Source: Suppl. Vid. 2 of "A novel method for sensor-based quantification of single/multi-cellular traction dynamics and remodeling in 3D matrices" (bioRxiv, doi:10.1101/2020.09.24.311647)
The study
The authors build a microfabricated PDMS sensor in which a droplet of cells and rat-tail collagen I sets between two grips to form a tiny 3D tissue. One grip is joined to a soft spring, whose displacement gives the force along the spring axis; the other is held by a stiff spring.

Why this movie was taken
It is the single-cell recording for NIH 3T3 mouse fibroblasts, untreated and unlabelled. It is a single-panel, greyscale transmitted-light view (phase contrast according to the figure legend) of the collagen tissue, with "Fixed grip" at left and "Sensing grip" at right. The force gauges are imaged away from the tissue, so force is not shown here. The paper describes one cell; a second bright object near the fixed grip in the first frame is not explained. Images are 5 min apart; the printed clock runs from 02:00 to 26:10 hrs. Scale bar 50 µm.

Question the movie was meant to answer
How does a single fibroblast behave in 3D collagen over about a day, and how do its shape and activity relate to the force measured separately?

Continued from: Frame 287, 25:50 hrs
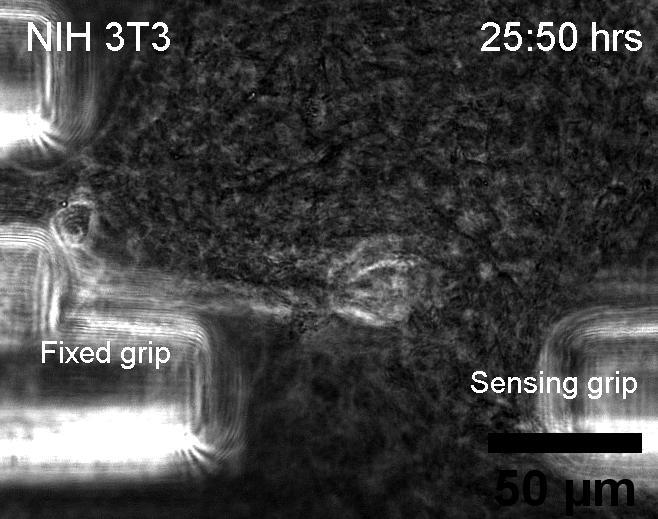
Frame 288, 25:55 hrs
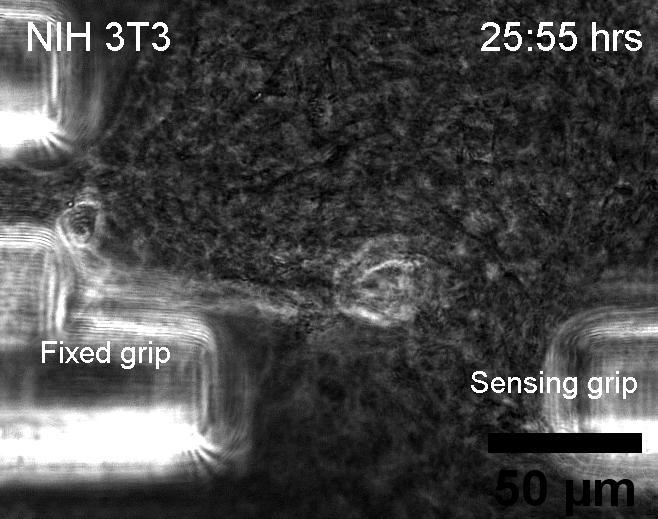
The fibroblast neither migrates nor repolarises in these five minutes. Its body appears about 2 µm closer to the sensing grip, but both grips, the neighbouring rounded cell and small marks in the gel move the same way by a similar amount. This mostly reverses the previous jump, so it is stage movement, not the cell pulling the collagen or deflecting the spring.

Relative to the matrix, the fibroblast keeps its full oval form. The curved streaks inside its faint outer margin persist and now enclose a rounder inner compartment more completely. That slightly favours a nucleus surrounded by cytoplasm, although folded cell edges remain possible without a label. No process extends clearly toward the sensing grip. The streaks along the free edge toward the fixed grip are a little dimmer and still separated from the body by a patchy gap, so the cell has not visibly rebuilt that link. The distance between the grips stays near its resting value, so the cell probably puts little net load on the sensor, although it could still hold local tension in the collagen around it.

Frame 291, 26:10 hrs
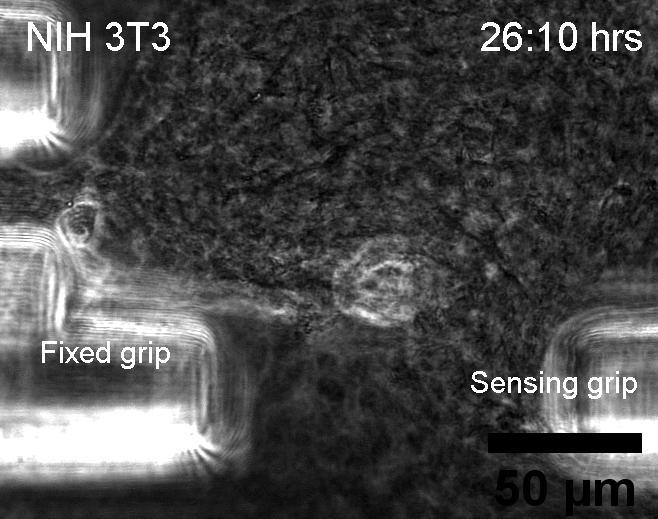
The fibroblast ends the recording in place, neither migrating nor polarising: over these 15 minutes its oval outline and centre stay fixed relative to the gel, and no process extends toward either grip. Inside it, the smooth curved streak breaks gradually into a more granular pattern. Moving organelles or a slowly turning nucleus could cause this, but so could slight focus drift, and the loss of that clean arc weakens my reading of it as a nuclear boundary. The streaks toward the fixed grip persist, still separated from the body by a patchy gap. The grips do not visibly shift and the neighbouring cell stays rounded.

Over the day, this fibroblast stayed round until about 08:00 on the clock, made two failed extensions, repolarised and migrated, then stalled while remodelling both ends. Its load followed much of that history: the sensing grip moved inward by about 0.5-1.5 µm while processes were out and returned to rest when they were lost, including now. Collagen toward the fixed grip stays several micrometres displaced without that load, so the cell has probably rearranged it lastingly. Grip movement shows the timing and direction of the pull; the spring calibration would be needed for force.

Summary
A fibroblast in collagen generally grips fibrils through integrins, extends actin-driven processes and pulls with actomyosin. Here it lies at the gel's free edge between a stiffly held grip and a yielding one. It stayed round until about 08:00 on the clock, with possible cortical activity late in that period. It then extended toward the fixed grip (08:20-10:35) and replaced that process with a longer one, reaching about 38 µm at 12:40. It lost this one too and was compact again by 14:15. By 16:30 it had moved into the gel and repolarised toward the sensing grip, and its body advanced about 16 µm by 17:40. It then stalled, stretched at both ends by 19:45, remodelled its processes, lost its sensing-side front at 24:15-24:45 and ended as a fuller oval at 26:10. The cell pulled as it did this. Collagen toward the fixed grip moved about 5 µm toward it, and the sensing grip moved inward by up to about 1.5 µm. Extension, selective adhesion, traction and retraction probably drove these cycles. Focus changes blurred many details.

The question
The movie shows the behaviour well in outline: a long rounded phase (02:00-07:50), failed extensions (10:35, 12:40), repolarisation and migration (16:30-17:40), then a nearly stationary body with changing processes (19:45-26:10). Shape and activity are episodic, not a steady progression to a spread cell. It also bears on force, because the sensing grip is in view. Measured against the fixed grip, it is steady within about 0.15 µm while the cell is round (05:00-09:30). It moves inward about 0.6 µm with the first process (10:10-11:00) and again with the second (12:35-14:05), returning to rest after each is lost. It moves in again as the cell migrates (from about 17:20), peaks near 1.5 µm at 20:35-21:45 in the two-ended cell, and is back at rest once the sensing-side front is gone (24:20 on). Pull therefore rises with anchored processes and falls with retraction, though not in proportion to shape. Force in newtons needs the spring calibration and the separate gauge record, and grip position before 05:00 is unreliable because focus drifted.

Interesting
First, the collagen keeps a memory of the pull. Between fixed grip and cell it begins moving toward the cell after 08:00, moves fastest at 15:15-18:00 and is still about 4.5 µm displaced at 25:45, when the sensing grip is back at rest. The free edge there is drawn roughly 10 µm into the gel between 15:00 and 22:00, and streaks along it persist. Confidence is high that the collagen moved, because distant gel and the fixed grip did not, but moderate that the change is permanent. In collagen microtissues of 3T3 fibroblasts, contractility likewise deforms the whole tissue during gap closure [PMC4799373]. Lysing the cell under reflection imaging would test whether any recoil remains.

Second, two processes fail before a third leads to migration, after the body has already begun moving inward. At 15:15-16:30 collagen converges on the cell from both sides, so two-sided adhesion may matter more than the new tip. The sequence is clear, the cause a guess. Actin and paxillin reporters with the force trace could test it.

Third, the neighbouring cell rounds and shrinks between 06:00 and 06:40, never clearly respreads, and is then carried about 4 µm toward the fibroblast with the collagen (15:00-21:00). It may be dying and mostly a passive marker, but it could add to the measured load. A viability dye would help.

